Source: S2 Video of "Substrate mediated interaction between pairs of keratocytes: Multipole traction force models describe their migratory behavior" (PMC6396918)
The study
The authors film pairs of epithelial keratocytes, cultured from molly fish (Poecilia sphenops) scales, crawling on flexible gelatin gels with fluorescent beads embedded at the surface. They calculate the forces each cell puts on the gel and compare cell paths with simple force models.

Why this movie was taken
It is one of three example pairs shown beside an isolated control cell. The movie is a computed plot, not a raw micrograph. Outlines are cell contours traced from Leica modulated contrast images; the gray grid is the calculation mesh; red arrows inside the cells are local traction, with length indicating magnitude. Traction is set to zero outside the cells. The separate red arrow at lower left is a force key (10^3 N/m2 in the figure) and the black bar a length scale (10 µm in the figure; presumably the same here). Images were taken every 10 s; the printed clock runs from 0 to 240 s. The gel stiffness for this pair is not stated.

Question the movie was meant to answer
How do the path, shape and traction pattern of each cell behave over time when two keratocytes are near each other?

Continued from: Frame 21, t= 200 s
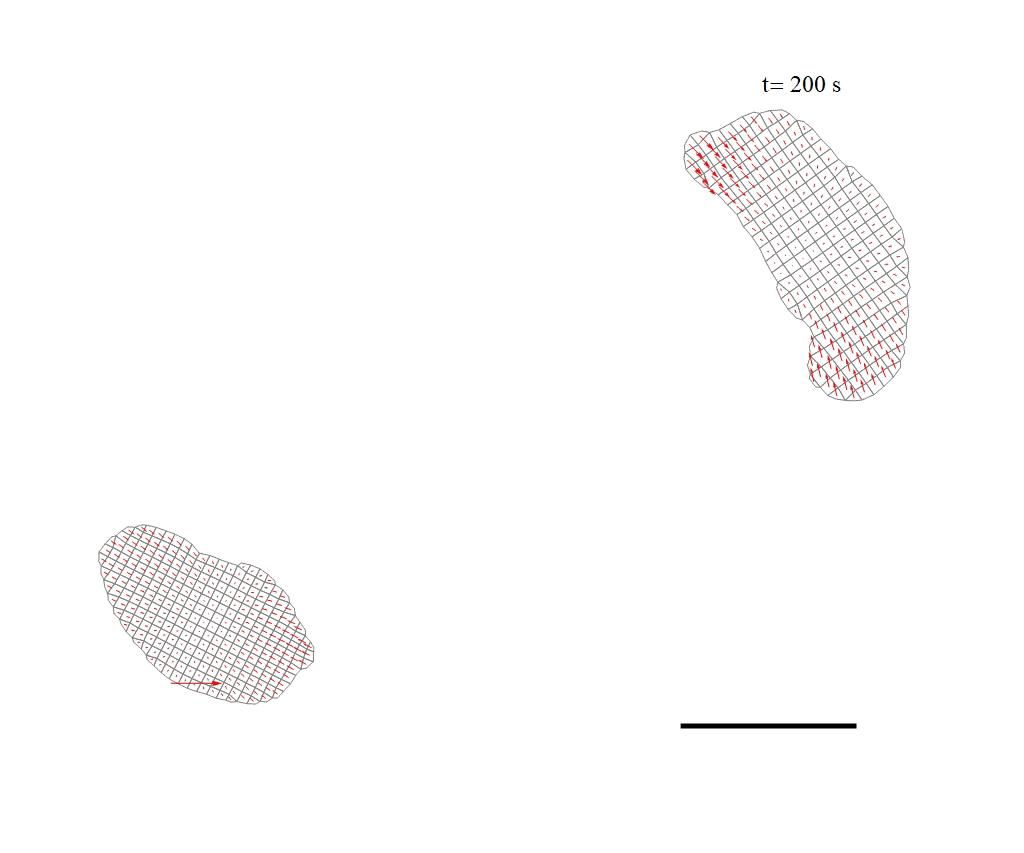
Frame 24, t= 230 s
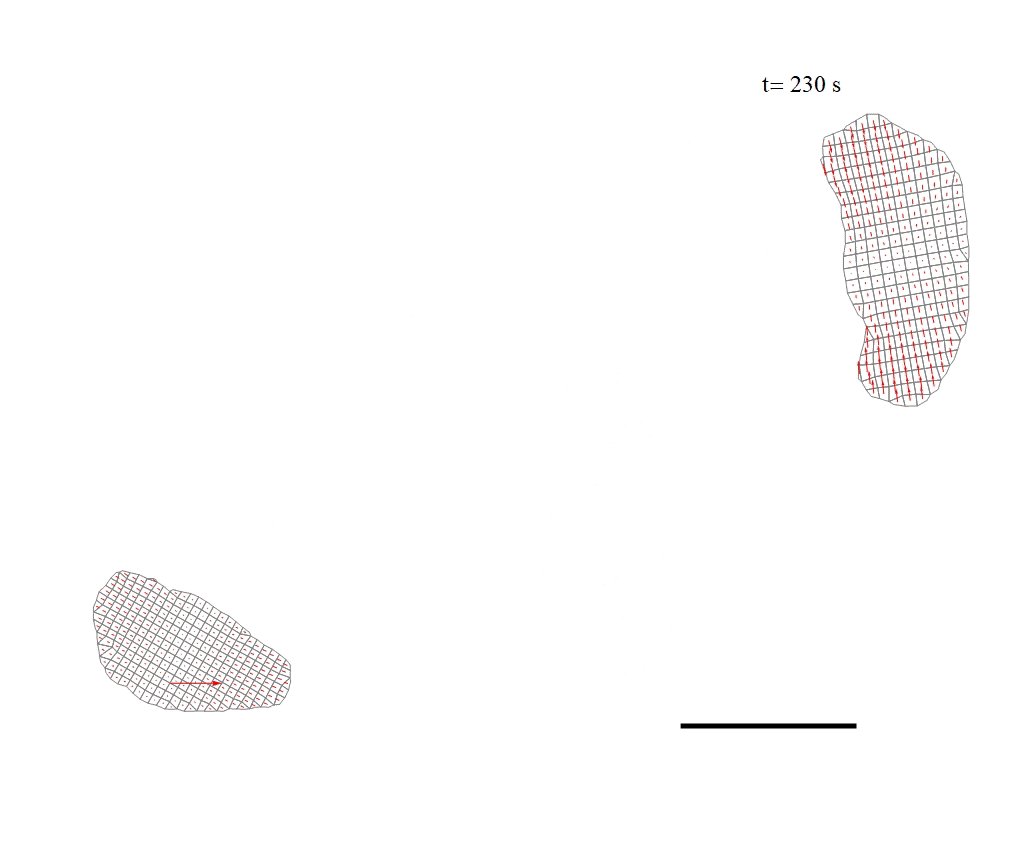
The larger keratocyte reabsorbs its trailing knob while still pulling hard, then relaxes. This near rear corner advances about 8 µm, fastest between 210 and 220 s, against 3 µm for the outer one. The cell turns by another 25° or so, mostly by 220 s, and the knob becomes a broad flank. Strong inward traction persists through the sweep, spreads across that flank, then weakens by 230 s as it slows. Adhesions there probably slipped or turned over under load rather than losing force when they let go.

The smaller cell contracts its footprint by roughly a fifth to a quarter: its rear advances about 3 µm while the front stalls near the inner flank, which tapers. Its outer rear corner sharpens into a tail, then rounds up by 230 s, probably through late release. Traction stays weak and falls by almost half more at 230 s, so lost spreading or uneven protrusion may matter more than a stronger squeeze. The rise at 210–220 s belongs to the larger cell alone, but the fall at 230 s is shared by both, so only the rise is clearly its own.

With the gap now near 36 µm, the larger cell's continuing turn is better explained by persistent internal asymmetry than by ongoing influence from its neighbour.

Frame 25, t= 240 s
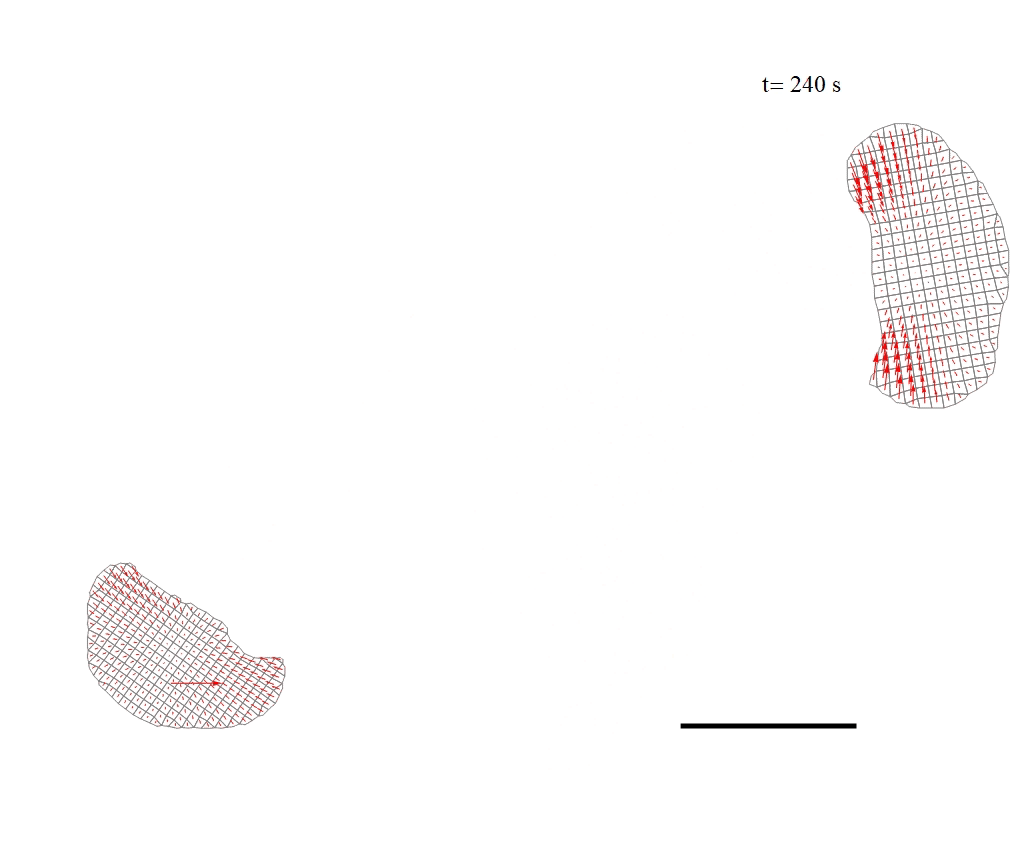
The larger keratocyte contracts hard across its rear while still gliding quickly: inward traction rebounds sharply in both rear flanks, back to about its 160 s level, and stays weak toward the front. Its middle advances about 2 µm in 10 s, one rear corner lags into a small point, and the cell shortens slightly. Myosin is probably squeezing against rear adhesions that still grip while actin pushes the front. Its axis hardly rotates, so its long turn pauses.

The smaller cell regains a crescent shape. Its front refills by about 1 µm and its rear draws in beside the inner flank, whose corner remains as a short hook, probably held by adhesions. Its two-flank traction also rebounds, to more than double its 230 s level, though it is still weaker than the larger cell's.

Both cells dropped and then rebounded together while about 37 µm apart. Separate contractions are possible, but repeated shared swings at this distance make a common source, such as a reconstruction error, a serious alternative, and no later frame tests it. Overall, polarity and the lateral pinch survive the encounter; the close-range turns permit mechanical influence but do not prove it.

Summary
These two keratocytes glide probably by actin pushing the front while myosin contracts across the rear and flanks; adhesions pass that pull to the gel. At 0 s they face converging paths about 12 µm apart, each with an inward two-flank traction pinch. They close in by 60 s, turning in the same sense so that at 70–80 s they pass flank to flank, under 1 µm apart, without visible contact. Neighbouring rear corners then release and the gap widens from 100 s.

Afterwards the smaller cell briefly turns back, then keeps a roughly steady heading while its flanks lag and catch up. The larger cell turns on until about 220–230 s, swinging some 135° overall. Traction pulses in both cells near 160 s, and rises at 210–220 s in the larger cell alone. At 240 s, about 37 µm apart, both rebound: the larger cell to about its 160 s level, concentrated in the rear flanks, the smaller to more than double its 230 s level. Both remain polarised, often with crescent outlines.

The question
The movie answers this partly. It describes each cell clearly: paths bend from converging to passing and diverging (0, 80, 120, 240 s), and shapes vary but keep front–rear polarity. The contractile pinch rotates with each cell and is never lost. Traction does not peak at closest approach: the smaller cell's falls by 60–80 s, and the larger cell pulls hardest when far away (160, 210–220, 240 s). However, much of the change from frame to frame is common to both cells, so the exact timing of traction peaks should not be over-read. The study's isolated control cell keeps its axis within about 6° over 300 s, with the same two-flank pinch, unlike either cell here; one control cannot show that the neighbour made the difference. Whether proximity caused the turns is unresolved. The larger cell turned before closest approach and continued long after, favouring internal asymmetry, but one pair, unstated stiffness and no displayed traction outside the cells cannot exclude influence through the gel.

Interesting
1. The larger cell's same flank leads most of its turn, whether far from or near the neighbour. This suggests a self-sustaining left–right asymmetry; models of turning keratocytes produce one through feedback between myosin distribution and cell movement (PMC5705165). Confidence: moderate. Test: image myosin and adhesions, and compare turning persistence in isolated cells on the same gel.

2. At 200–220 s, this outer-turning rear corner sweeps forward while under strong inward traction. Greater stress-fibre contraction on one side is proposed to speed that side and turn the cell toward the other (PMC12582641), and adhesions may slip under the load. Confidence: moderate for the pattern, low for the mechanism. Test: image an adhesion marker with traction, then inhibit myosin locally.

3. Traction in the two cells rises and falls together, at any distance. Estimated from the drawn arrows, it changes in the same direction in 19 of 24 frame steps (correlation about 0.7), and the link is no weaker after 170 s, beyond 24 µm; the shared peak at 160 s, 23 µm apart, is the clearest case. The study's two other pairs show similar shared swings (about 0.8 and 0.6). A link that does not fade with distance fits a shared measurement or reconstruction error better than signalling, though long-range mechanical coupling is not excluded. Confidence: moderate for the shared swings, low for the cause. Test: image faster, check cell-free bead noise, reanalyse each cell separately, and measure correlations between cells too far apart to interact.

